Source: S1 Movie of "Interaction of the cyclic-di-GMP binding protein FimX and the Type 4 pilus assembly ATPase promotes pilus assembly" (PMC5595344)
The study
The authors ask how FimX, a protein that binds the second messenger c-di-GMP and is needed for type IV pilus assembly, works in the rod-shaped bacterium Pseudomonas aeruginosa. Repeated extension and retraction of these pili lets the cells crawl over surfaces ("twitching").

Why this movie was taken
It is part of the basic description of where FimX sits in live cells. The bacteria are strain PA103 lacking its own fimX gene and carrying a plasmid for FimX fused to the red fluorescent protein tdimer2 (red signal = tagged FimX). They are held between a 1% gel pad and glass and imaged by spinning disc confocal fluorescence microscopy with a 60x objective. Single panel, red channel only, so cell outlines are not shown separately. One frame about every 20 s, 21 frames; the red clock at the top runs from 0 to about 6 min 39 s. No scale bar is visible in the frames supplied.

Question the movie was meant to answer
Where is tagged FimX within the cells over time, and how does its position relate to whether and which way the cells move?

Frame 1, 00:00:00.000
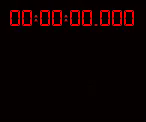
Pseudomonas aeruginosa crawls by twitching: it assembles type IV pili from PilA subunits, usually at a pole, using the ATPase PilB. The pilus tip sticks to the surface, and PilT-driven disassembly reels the filament in and drags the cell along. A cell with pili working at one pole should therefore move with that pole in front, and reversing would require shifting the active machinery to the other end. FimX favours the assembly step. Earlier work showed that it binds c-di-GMP tightly through a degenerate EAL domain and tends to gather at a pole, so it could help decide where pili are made. Here the fusion is the cell's only FimX, so tdimer2 signal reports where that protein collects, with no untagged copy competing for sites. The test is whether FimX concentrates at the leading pole and relocates when a cell changes direction.

At time zero no cell or FimX focus can be made out; the field below the clock is essentially dark. The labelled bacteria may simply lie outside the field, or weak signal may have been lost when the opening frame was encoded, since even background grain is missing. Either way, this does not show that FimX is absent or dispersed. Cell position, polarity and movement cannot yet be judged, and this frame gives no usable baseline.

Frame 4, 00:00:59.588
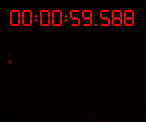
FimX is now resolvable as compact foci, so at least some of the protein is gathered at discrete sites instead of being spread evenly along the cell. Faint tdimer2 signal first appears near the edge of the field at about 40 s, as two or three weak spots. By 59.6 s it forms one stronger and one weaker focus, only about two and a half focus widths apart. That is probably too close for the two poles of one typical rod lying flat, so neighbouring cells, each with a single focus, are the likelier reading. One short or tilted rod with unequal FimX at its poles remains possible without an outline.

The foci changed arrangement within 20 s, which could mean that a cell twitched or pivoted into view, probably by pilus retraction. Passive drift or a change of focus would look similar. The spots cannot be matched securely between frames, so neither a leading pole nor FimX transfer between poles can be assigned yet. The sudden appearance is not evidence of new FimX synthesis.

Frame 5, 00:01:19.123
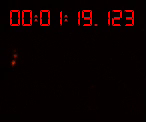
The FimX-bearing cells have moved farther in from the field edge, with the protein still held in compact clusters. The pair has shifted the same way while keeping roughly the same close spacing, the weaker focus travelling farther, so the line between them has tilted. A third, fainter focus lies beyond the weaker one. A rod has only two poles, so this favours neighbouring cells, though a non-polar cluster is not excluded.

The shift is also largely sideways to the line of foci, whereas a twitching rod usually advances pole first. Adjacent cells moving together, each with FimX at one end, would fit; one cell pivoting or drift could look similar, with no clear fixed reference. The foci are brighter, probably from better focus or local gathering of existing FimX, since 20 s is too short for new tdimer2 to mature. Leading poles remain unassigned.

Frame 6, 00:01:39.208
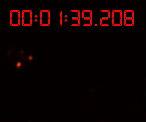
The FimX clusters are now separating, which fits at least two cells twitching independently better than one rigid rod. If the foci are matched by nearest position, all three moved farther in from the field edge, but the weaker of the original pair went more than twice as far as the brightest, and the gap between them has nearly doubled in 20 s. The fixed poles of a single flat rod could not do this, though a tilted rod settling onto the surface could. Unequal displacements also argue against drift alone, so the pivoting-cell reading from my last note loses ground.

FimX stays compact while its carriers travel, as expected if it is anchored at pole-associated pilus machinery. A fourth, dim cluster has appeared near the edge, behind the others. It and the other faint focus could be FimX-poor lagging poles of the cells carrying the brighter foci, but without outlines this pairing is a guess. No reversal or pole-to-pole transfer is evident.

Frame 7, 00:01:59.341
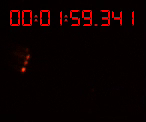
The FimX-bearing cells now look like a small group of rods lying side by side, each probably with FimX at its front pole. Four compact foci form a nearly evenly spaced row, separated by little more than two focus widths, closer than the two poles of a typical rod. Faint tdimer2 haze extends behind the row toward the field edge, as low-level FimX in trailing cell bodies would. The brightest focus moved farther inward while also slipping along the row, whereas a dim, distant spot stayed almost still, arguing against whole-field drift.

The cell that had pulled ahead by 1:39 has not held its lead. No focus now lies as far into the field, so unless its FimX faded it slipped back a little, as a rod could when a pilus lets go or a neighbour pulls on it. Foci between the ends of the row cannot be matched securely, so which cell retreated is unclear.

This weakens my suggestion that the faint foci were lagging poles; they may be front poles of neighbouring cells. P. aeruginosa often twitches in such aligned rafts, held by pili and side contacts. A chain of cells remains possible, and no pole switch is demonstrated.

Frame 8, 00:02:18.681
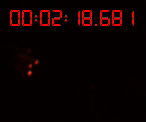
The cells in the group are advancing at different rates, probably each pulled by its own pili, with FimX staying compact at what looks like the front pole. Matching foci by nearest position, all four moved farther into the field in broadly the same direction. The second in the row went farthest and now leads, the brightest went somewhat less far, the one between them about half as far as the leader, and the faintest barely moved, so the row has broken up. The distant dim spot shifted a different way, which again argues against drift.

Faint tdimer2 streaks now run back from the leading foci, roughly along the line of travel. They probably mark cell bodies containing diffuse FimX, which strengthens the side-by-side reading over a chain. Cells in a raft can slide past one another like this. The slow, faint focus could be a less active cell with little FimX, or one out of focus. I see no reversal or pole-to-pole transfer, so whether FimX relocates when a cell turns is still untested.

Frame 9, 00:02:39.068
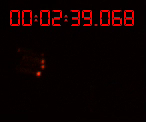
The raft of *P. aeruginosa* is advancing as side-by-side rods, with most FimX at the front poles. Diffuse tdimer2 now shows parallel cell bodies trailing behind the foci, which makes a chain of cells unlikely. By nearest reasonable matching, the brightest focus moved inward by over a third of a visible body length in 20 s. The previous laggard in the middle moved farther and caught the former leader, which slowed. Such uneven steps would fit separate pulls by pili plus drag between neighbours.

The outermost rod differs: a faint streak joins a weak focus at its front to a slightly stronger one at its rear, probably FimX at both poles. If so, this cell caught up without a strong front cluster, perhaps partly carried by its neighbours, which weakens my suggestion that it was less active. Alternatively, its earlier focus slid backward, and pole-to-pole transfer cannot be excluded. No cell visibly reverses.

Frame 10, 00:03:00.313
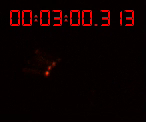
The raft keeps advancing front pole first, but the rod with the least FimX at its front has travelled farthest. By nearest matching, the outermost cell moved about 0.7 of its own length in 21 s and now leads; the next cell covered roughly half a length and the other two about a third. The fronts therefore form an oblique row, as expected if neighbours slide past one another.

The outermost cell's weak front and slightly stronger rear foci moved together at an almost unchanged separation, supporting one rigid rod with FimX at both poles and weakening the idea that its focus slid backward. It also turned inward by roughly 10°, perhaps through an off-axis pilus pull or contact with its neighbour. The brightest cell shows a faint body behind its front focus, with no clear rear cluster.

Focus brightness thus does not predict speed here: a little front FimX may suffice, or neighbours may help carry this cell. No reversal is visible.

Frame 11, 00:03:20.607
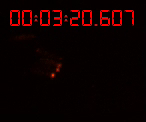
The three rods with strong front FimX keep advancing, while the cell with FimX at both poles has almost stopped. By nearest matching, the brightest and third foci moved about a quarter of a body length and the one between them about a third. The outermost rod shifted less than a tenth of its length, partly sideways, with both foci keeping their spacing. Its large step last time was therefore a burst, as expected when a pilus retracts, detaches and must be replaced. Pili pulling at both poles could also oppose each other, but that is a guess. The stall fits weak front FimX better than the burst did, though one interval cannot link FimX amount to persistence.

A separate, rod-length streak of tdimer2 has appeared beyond this cell, with no strong polar cluster. It is probably another cell with mostly diffuse FimX, newly arrived or newly in focus, so its motion is unknown. No cell visibly reverses.

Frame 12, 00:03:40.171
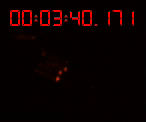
The raft keeps twitching forward, and the stalled outermost rod has started again with its FimX arrangement unchanged. By nearest matching, both of its foci advanced a little over a quarter of a body length at constant spacing, the weaker still in front, so its pause required no visible FimX shift between poles. The third cell beside it moved almost the same distance and direction, which suggests that the neighbour tows it through side contact, or that both pull at once. The brightest cell advanced about a quarter length, the one between them less.

A faint focus now marks the rear of the brightest cell, a rod length behind its front and joined to it by a weak streak. This revises my earlier reading of no rear cluster: FimX probably sits at both poles, heavily biased forward, though better focus could have revealed it.

The separate rod has barely moved, yet shows a weak focus at its inner end. Whether FimX is gathering there before movement is unknown.

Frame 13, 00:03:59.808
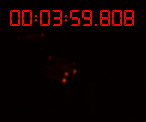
The separate rod has begun to move toward the pole where FimX had just become visible. Its inner focus is now more distinct and has advanced about a third of a body length, with the diffuse tdimer2 body following and tilting slightly. This order, focus first and then movement, fits FimX promoting pilus assembly at the new front. It is one cell, though, and better focus could also have sharpened the cluster. Dim spots beside the raft and ahead of it barely shifted, so whole-field drift is unlikely.

The raft continues front pole first. The brightest cell and its neighbour each moved about a quarter length, while the third went nearly 0.4 and pulled ahead. The outermost rod kept its two foci at constant spacing, advanced about 0.3 of a length and swung by roughly 7°, its rear drawing closer to its neighbours. Its steps do not copy the third cell's one for one, which argues against rigid towing. Since 2:39, however, these two have covered almost the same distance, about 1.35 body lengths against 1.0 to 1.1 for the other pair. Loose coupling by side contact therefore still fits, with the outermost rod alternately lagging and catching up.

The brightest cell's rear focus is no longer distinct, so its FimX at both poles is less secure. No cell reverses.

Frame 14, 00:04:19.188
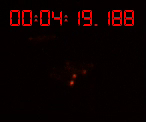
FimX in the separate rod has changed its polar balance while the cell keeps moving forward. The cell advanced about half a body length, but its front focus faded and a clearer tdimer2 focus now marks its rear. This is the first candidate here for FimX shifting between poles, perhaps ahead of a reversal. Loss at the front and diffusion to the rear could fit within 20 s, but slight tilting out of focus could mimic it. Moving on with a weak front cluster weakens my focus-first inference; a pilus already assembled could still be retracting.

The outermost rod made another burst, roughly three-quarters of its length, and is leading again with both ends only dimly marked. It swung a further 9° or so. The third cell moved about 0.4 of a length and its focus dimmed, while the two with the strongest front FimX each covered about a third. FimX brightness still does not predict step size, and no cell has reversed.

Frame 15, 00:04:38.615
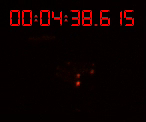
The separate rod has stalled and its FimX is diffuse again. The rear focus that I called a candidate for pole-to-pole transfer has faded without any clear backward movement, so that event now looks brief or no more than a focus effect. Losing both polar clusters as movement stops would fit FimX supporting pilus assembly, but one dim cell cannot establish that.

The outermost rod has also nearly stopped after its burst, although its front and rear foci look sharper, so a visible front cluster does not guarantee movement. Probably it is between productive pilus retractions, or pili at its two poles oppose each other. The third cell, its front FimX brighter again, advanced about 0.3 of a body length and drew almost level. The brightest cell moved about a quarter and its neighbour less, front poles still leading. Faint signal about a rod length behind both could be minor rear FimX pools or just the cell ends. No reversal is visible.

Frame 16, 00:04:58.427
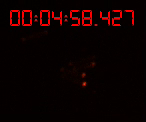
The separate rod has now backed up, the first visible reversal here. Both its ends shifted outward by about a third of a body length, and the cell turned about 14°. FimX has regathered at both poles in nearly equal amounts after being diffuse, so the outer pole, now in front, holds no clear excess. That pole also showed FimX about 40 s ago, so I was too quick to discount it as brief or a focus effect. FimX at the outer pole, a stall, then motion toward that pole fits pilus assembly switching ends. Yet the equal foci do not show a transfer from one pole to the other, and one dim cell, lost from focus in between, cannot prove the order. A cell with FimX at both poles could pull from either.

In the raft, the two cells with strongest front FimX advanced another fifth to quarter length. The outermost rod apparently pivoted almost 20° about its nearly stationary rear, and the third cell's front swung with it, splaying the raft. An off-axis pilus pull plus side contact could do this. The outermost rod's front FimX is now very faint, making this matching less secure.

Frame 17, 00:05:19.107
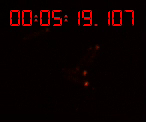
The raft of *P. aeruginosa* has split. The outermost and third rods swung together by roughly 40°, staying side by side and leaving their two neighbours. The outermost rod's faint end foci kept their spacing but moved in opposite senses, so this rod turned about its middle. The third cell's front travelled about 0.7 of a body length with its FimX focus intact. Its pili are probably pulling off-axis, turning the attached neighbour with it. A steering change therefore needed no visible FimX relocation.

The two cells with the strongest front FimX moved only about a tenth of a length, so a persistent cluster marks a pole that can lead without ensuring movement.

The separate rod has not continued its reversal: FimX is again clearest at the inner pole, the outer focus has faded, and the cell crept slightly inward while turning. My reversal now looks like a single backward step. FimX may be alternating between poles, though tilt out of focus could mimic that.

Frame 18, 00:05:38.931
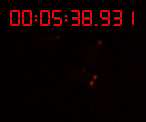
The separate rod has resumed inward travel, led by the pole where FimX had regathered. The cell advanced about half a body length while turning about 15°, so its backward step was brief. Again the FimX focus became clear before the main advance, as expected if FimX promotes pilus assembly there. The outer end is now faint, though focus may contribute.

In the pair, the brightest cell advanced about a fifth of a length and its neighbour over 0.4, after both had nearly stalled. The neighbour's front FimX is unchanged through stall and restart, so cluster brightness did not set when it moved. The brightest cell's cluster has lost about a third of its signal since 4:58 while its neighbour's held steady, so bleaching alone is unlikely; FimX may be leaving that pole, or the cell tilting. A weak rear focus followed the neighbour's front at almost constant spacing, so this cell probably holds FimX at both poles, biased forward.

The outermost rod turned another 16° or so, but about its nearly stationary front: its rear was displaced in the direction its advancing neighbour moved, perhaps dragged by contact. My off-axis pilus explanation for the split may therefore be incomplete. The third cell, its front FimX intact, advanced about a quarter length.

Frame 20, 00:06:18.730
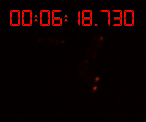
The split raft is now two pairs crawling apart, each with FimX still at its front poles. In the breakaway pair, the third cell advanced about a fifth of its length and then nearly stopped, its front focus dimming slightly. The outermost rod, with only faint front FimX, sped up, covered over a third of a length and drew level and parallel. Its rear followed along its own axis, so any drag from the other pair has ended. Side contact or guidance by its neighbour may help align it.

In the other pair, the brightest cell kept a slow, steady pace while its neighbour almost stalled. Their fronts have spread apart, although both clusters persist.

The separate rod gained about a quarter length, then pivoted roughly 17° about its middle and slipped slightly back. Its front FimX has given way to weak signal at both ends and along the body. That again fits stalling with loss of polarity, but tilt could blur the focus, and no sustained reversal followed.

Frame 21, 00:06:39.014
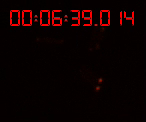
The breakaway pair has burst forward together, although the third cell had nearly stopped one frame ago. Its front and rear ends each advanced about 0.4 of a body length. The outermost rod's rear moved about half a length the same way, but its front is probably under the clock. The third cell's front FimX is dimmer and its rear signal clearer, yet the cell kept moving forward. A pilus assembled earlier may be retracting as FimX redistributes, though tilt could contribute, the rear pool is diffuse, and the front lies close beneath the clock.

In the other pair, both cells advanced about an eighth of a length, the neighbour restarting while both clusters stayed at the front.

The separate rod slipped back again, by under a tenth of a length, with weak FimX at both poles, the outer slightly clearer. That could begin another reversal, but the movie ends here. Overall, a strong polar FimX cluster marks the leading end in three cells of the raft without setting step size. The outermost rod is the exception: from 2:39 until its front was lost from view, its brighter pole trailed. Relocation driving reversal remains only suggested.

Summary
Pseudomonas aeruginosa crawls by extending polar type IV pili and retracting them, which pulls the cell along with the pulling pole in front. FimX supports pilus assembly, and its tdimer2 tag reports where the protein gathers. Pili themselves are not visible here. FimX foci were resolvable by about 1:00, and by 2:39 faint cell bodies showed a raft of about four side-by-side rods. Three had strong FimX at the front pole; the outermost had weak foci at both ends, the rear one brighter. The raft advanced in uneven steps, as expected if each cell pulls separately and drags on its neighbours. Between 4:58 and 5:19 it splayed and split into two pairs, which then moved apart. The two cells with the strongest clusters kept them in front to 6:39, although the brightest lost more than half its signal and its neighbour only about a fifth. A separate, dimmer rod, seen from 3:20, advanced, stalled (4:39), stepped back (4:58), resumed inward travel (5:39) and slipped back again (6:19 and 6:39), while its weak polar foci changed balance.

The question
Partly. FimX is mostly concentrated at poles, with a diffuse remainder along the body, and in the strongly labelled cells the main cluster sits at the leading pole. This is clearest from 2:39 to 4:58, and in the two brightest cells until 6:39. It agrees with other work placing FimX at leading poles of twitching cells (PMC12533971; in Xanthomonas, PMC8389850). The match is imperfect: the outermost rod led at 3:00 and 4:19 with little FimX in front, and its brighter pole trailed from 2:39 to 6:19. Whether FimX relocates when direction changes is only suggested, by the separate rod at 4:19–4:58 and 5:19–5:39. When it stepped back at 4:58, its two poles were about equally bright, so no transfer is shown. That is one dim cell, sampled every 20 s without an outline, and tilt could mimic its shifts. Association with movement does not show that FimX causes it.

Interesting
First, front FimX did not predict step size: the outermost rod made the largest steps at 3:00 and 4:19 but stalled after each. From 2:39 to 4:39 it covered the same distance as the third cell beside it, about 2.1 body lengths, against 1.5–1.7 for the other two. Neighbours may therefore carry it; the authors describe a cell with FimX at both poles in a companion movie as apparently dragged. I am fairly sure of the mismatch but less sure of the cause. Labelling pili and FimX together in isolated and touching cells would test this.

Second, the third and outermost rods turned away together (4:58–5:19) without visible FimX relocation, so groups may steer through off-axis pulls and side contact. The turn is fairly secure, the mechanism a guess. Faster imaging with cell outlines and labelled pili, plus mixing in pilus-less cells, could separate pulling from dragging.

Third, the raft's brightest cells kept stable polarity while the separate rod's fluctuated. Contact could stabilise polarity, or cells could differ in c-di-GMP, plasmid expression or time on the surface; FimX has been reported to switch poles less often after an hour on a surface (PMC10519157). Confidence is low, with so few cells. Tracking many single and grouped cells with chromosomal FimX fusions and a c-di-GMP reporter would distinguish these.

